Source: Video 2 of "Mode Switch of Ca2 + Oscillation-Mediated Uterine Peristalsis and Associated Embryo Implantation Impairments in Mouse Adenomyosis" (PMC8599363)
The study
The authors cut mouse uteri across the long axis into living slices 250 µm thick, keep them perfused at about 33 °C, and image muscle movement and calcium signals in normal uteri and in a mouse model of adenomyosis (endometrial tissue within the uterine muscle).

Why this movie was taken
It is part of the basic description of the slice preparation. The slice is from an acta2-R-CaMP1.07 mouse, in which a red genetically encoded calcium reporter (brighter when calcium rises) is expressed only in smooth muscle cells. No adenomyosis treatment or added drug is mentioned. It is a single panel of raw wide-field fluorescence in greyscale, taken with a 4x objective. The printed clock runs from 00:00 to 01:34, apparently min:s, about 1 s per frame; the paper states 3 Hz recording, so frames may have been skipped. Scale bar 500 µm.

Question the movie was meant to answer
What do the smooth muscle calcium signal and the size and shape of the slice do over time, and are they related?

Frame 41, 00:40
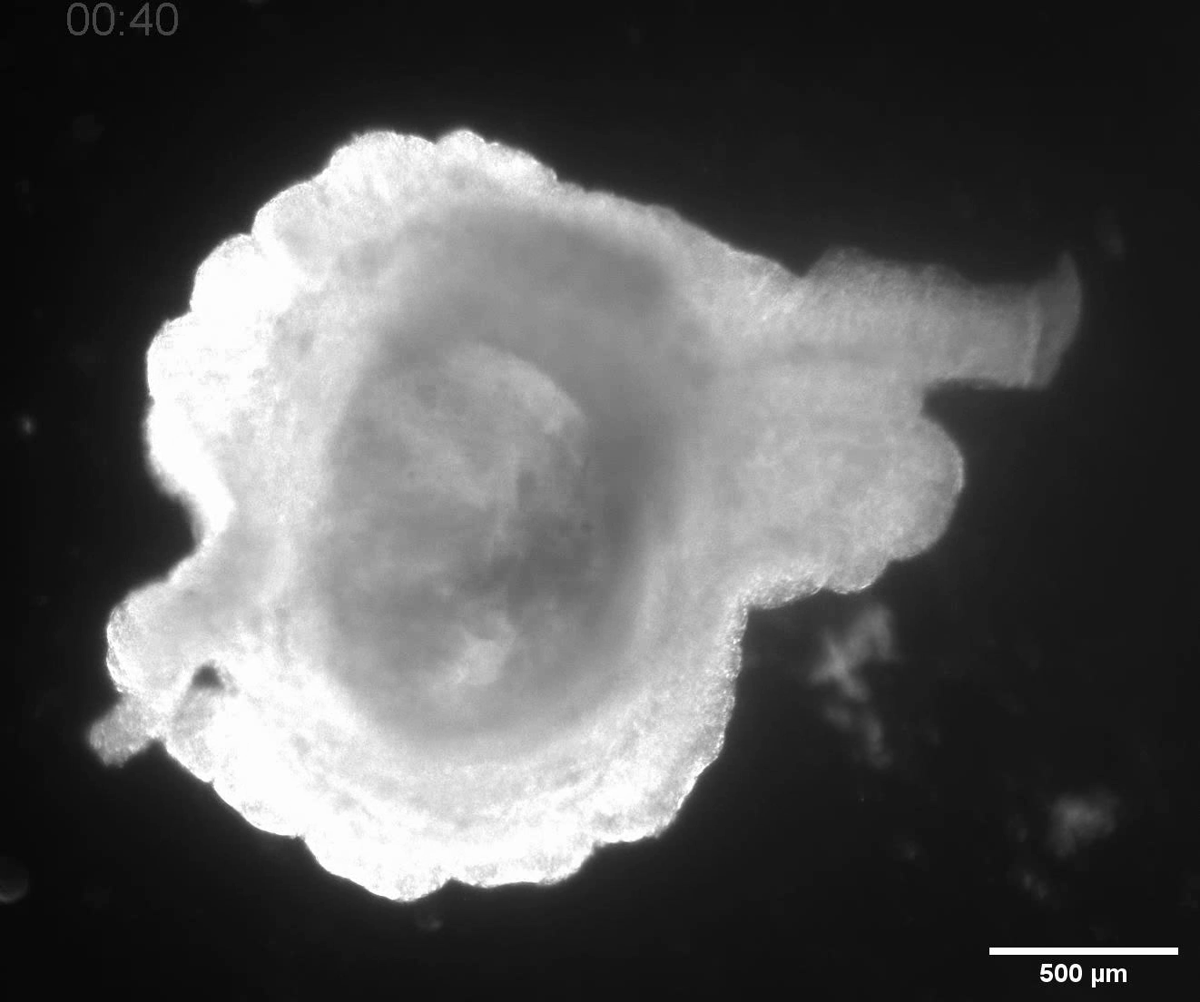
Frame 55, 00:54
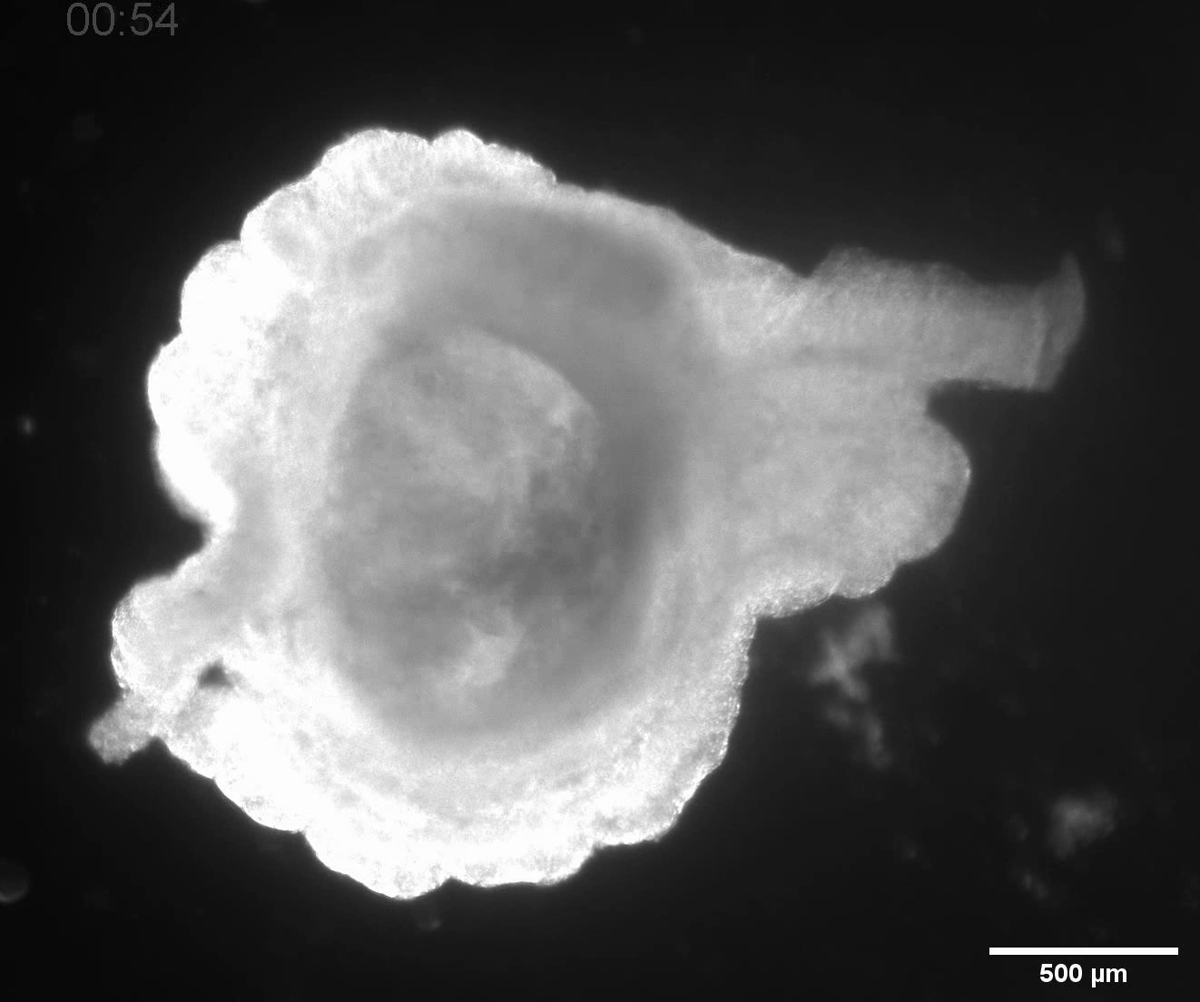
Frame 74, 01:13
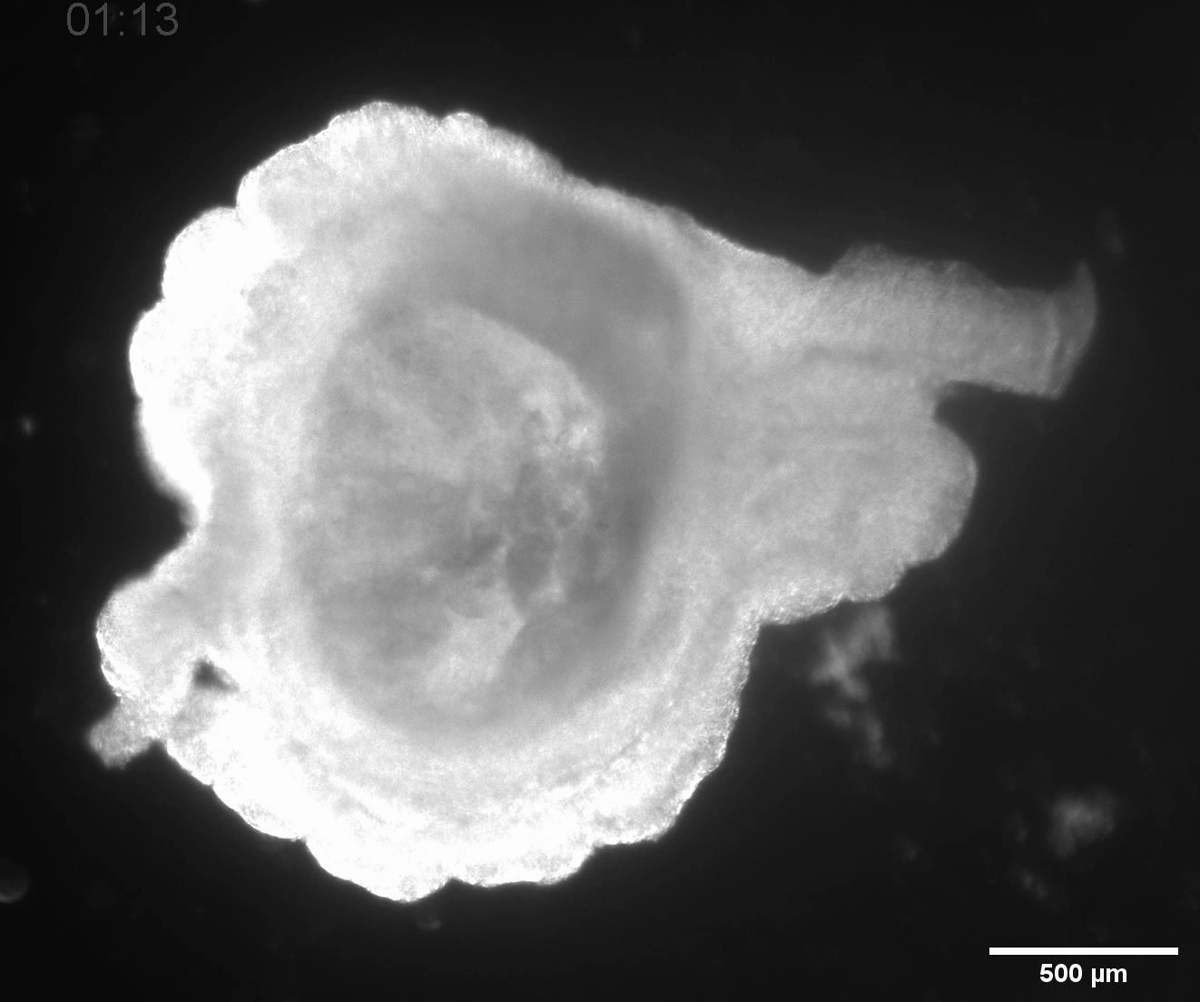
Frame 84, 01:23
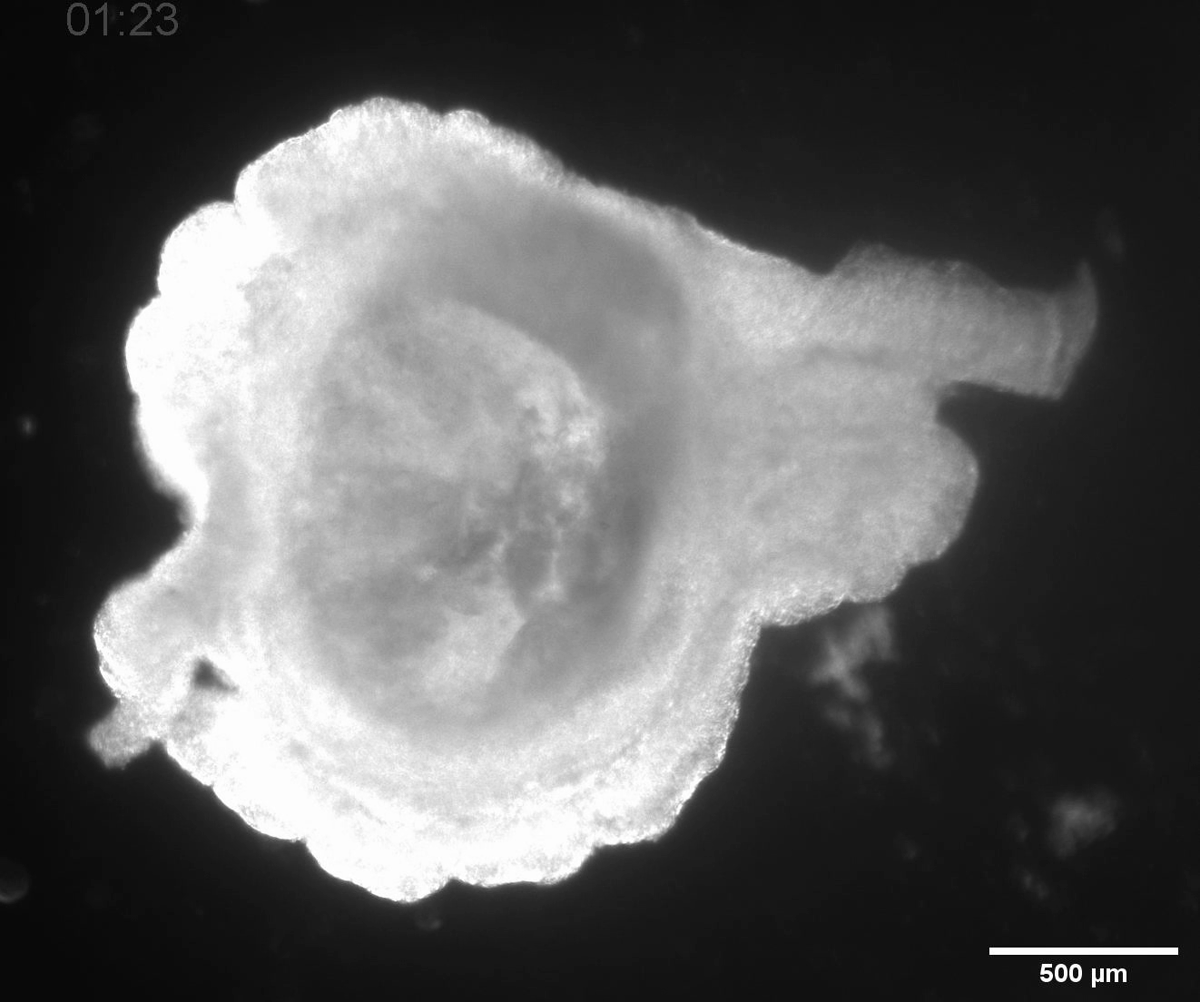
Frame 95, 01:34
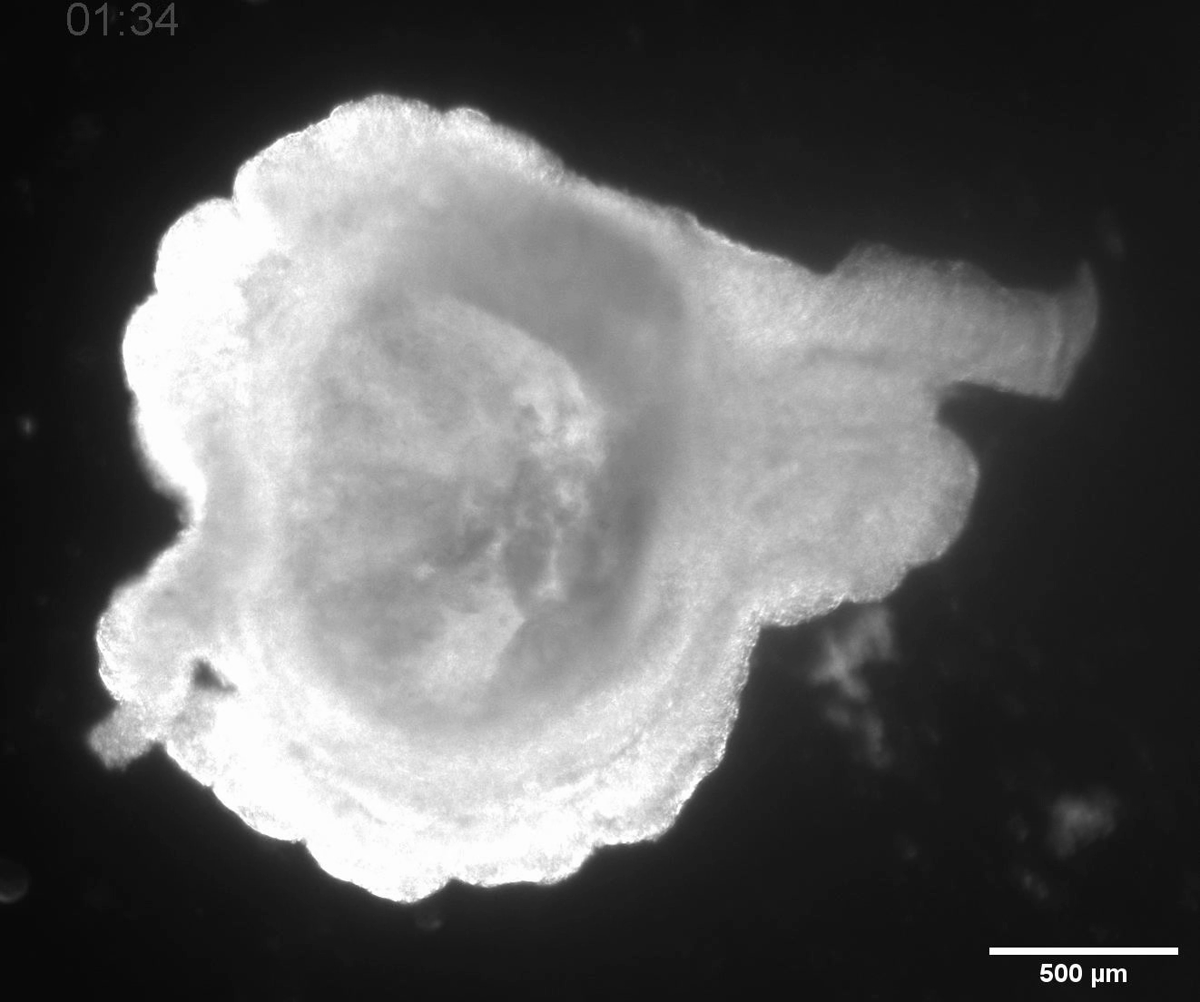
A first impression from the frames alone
The 'residual tone' between twitches may be the slow creep component rather than active tone. Seen: between twitches the wall eases only to about 120-130 µm inside rest. After the last twitch it releases fast to about 105 µm by 01:02, then creeps to 65, 50 and 40 µm at 01:13, 01:23 and 01:34. Inference: extending that slow creep back to the last twitch gives roughly 120 µm, close to the floor between twitches. The fast component may therefore relax almost fully in every cycle, and the floor may be a slow element (viscoelastic tissue or slowly detaching cross-bridges) that the twitches ratchet up and that has no time to recover in five seconds. This is an alternative to the notes' explanation of incomplete myosin dephosphorylation and calcium-maintained tone. However, R-CaMP stays slightly raised between twitches, which favours at least some active tone.

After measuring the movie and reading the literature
Partial relaxation between uterine twitches largely matches slow recovery
Between rapid twitches one uterine slice never fully re-expands, and most of this leftover shortening could be an interrupted slow recovery, but the movie is too coarse in time to prove it and cannot say whether the slowness comes from passive tissue, slowly releasing muscle motors or lingering calcium.

When a ring of uterine muscle fires a burst of twitches, it does not return to rest between them. Is the residual shortening held by continuing muscle activity, or left over because recovery is slow?

First, the limits. No drug was applied, frames are one second apart, and this movie has no usable calcium signal, so the decisive tests cannot be run. The only two-second prediction available in it missed, by 0.82 points of slice area.

The observation holds. Five of six floors on the upper wall are 114-121 µm inside rest (the first is 67), followed by 108, 65, 52 and 42 µm at 01:01, 01:13, 01:23 and 01:34. Floating debris did not move.

The interpretation is half right. By area, slow recovery projected back to the last twitch accounts for 69-87% of the floor, and 67-80% two seconds later, depending on the curve. All later floors lie above the projection, so the fast part does not relax almost fully. Releases within the burst follow the release after it in 4 of 4 one-second predictions, and in 5 of 6 tested cycles of Video_4. An interrupted relaxation is thus the likeliest account, about 60%, for these two bursts. A small additional active term is not excluded.

The origin of the slow phase is untested. A linear passive element pumped up by twitches should rise through the burst; floors rise once and then stay flat or fall, and the model misses in 4 of 4 traces. Video_6 floors rise slightly, and the model fits the tail poorly, so this is not final. Fast loading with slow release suits slowly detaching cross-bridges, described in other smooth muscle. Lingering calcium also fits: in 4 of 4 troughs from two calcium movies the signal exceeds that on the later tail at similar shortening. That favours some active drive, although a mainly non-muscle patch shows it too. Slow recovery and active tone may be one process.

One correction matters. The file is very probably not the calcium-reporter movie. Its trace matches Figure 5A by eye, its clock has the contraction-imaging rate, and its brightness changes by a few percent with inconsistent sign, against about 200% in the R-CaMP figure. All four greyscale movies fit panels one step from their captions. The reader's remark about raised R-CaMP has no support here, and the slice is probably a vehicle-treated adult control.

The paper plots the floor and recovery but, in the passages read, does not analyse them. This is ordinary two-phase smooth muscle relaxation in a new setting.

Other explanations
Origin of the slow part (judgements, not fits; none tested by intervention):
(1) Slowly detaching cross-bridges, about 40%. For: fast loading and slow unloading; known two-phase relaxation (PMC11007923). Against: detach constants there are much longer (carotid 1,056 s); no perturbation here.
(2) Slow calcium tail / calcium-maintained tone, about 35%, may coexist with (1). For: 4 of 4 troughs above tail at similar area; area and calcium tails fall together in 2 of 2 calcium movies (rank correlation 0.96, 0.99, inflated by shared monotonic decay). Against: central-patch signal, compaction, colour-map decoding.
(3) Passive viscoelastic recovery, about 15%. For: Video_6 floors rise slightly (5.7 to 6.0%) as a ratchet would. Against: flat or falling floors in the main movie and Video_1 (4.79, 4.76%); linear model misses 4 of 4 traces.
(4) Asynchronous regions, about 10% as main cause. For: left-wall edges move oppositely early on. Against: all four upper-wall lines show the floor.
(5) Extra sustained active term on top of the slow part: not excluded; the floors exceed the extrapolation, and one two-second prediction misses.
(6) Drift or display artefact: <2%.
(7) 'R-CaMP stays slightly raised': unusable. Six tracked patches change by about -5 to +6% with opposite signs, against about 200% in Supplementary Figure 2.

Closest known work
Nearest opened: PMC11007923, skinned guinea-pig taenia caecum and carotid artery: fast and slow relaxation after calcium removal, slow part attributed to latch-like bridges, accelerated by cytochalasin D and, in earlier work, blebbistatin. Same: fast/slow division, inhibitor logic. Left as new here: applying it to the floor between twitches of a spontaneously bursting uterine slice, by matching releases during and after the burst in two movies; no new mechanism.
PMC4503816 (opened): human myometrium slices with calcium and displacement; relaxation slows after prolonged oxytocin. Differs: separate phasic contractions, drug-induced slowing.
PMC8599363 (source, opened): plots the trace without this analysis.
PMC1459146 (abstract opening only): airway contraction set by calcium oscillation frequency; agonist-driven.
PMC3084699 (abstract opening only): uterine excitation-contraction model.

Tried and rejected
Calcium from this movie: patch changes of a few percent, inconsistent in sign. Stray-light haze as a total-signal proxy: follows slice area, not used. Linear ratchet: misses floors in 4 of 4 traces. Two slow elements: 3 of 4 fits degenerate, with constants of 0.1-5 s that merely follow the data. Late-window extrapolation of area: 7.2-8.0% with a constant, 4.8-6.1% without, so not decisive. Crude masks and colour decoding of Videos 1 and 6 replaced by hue decoding. Release test not run on Videos 1 and 6. Correction to my first version: recovery in Videos 3 and 5 takes about 15-50 s, not 15-40 s; the main claim was lowered from 75% to 60%.

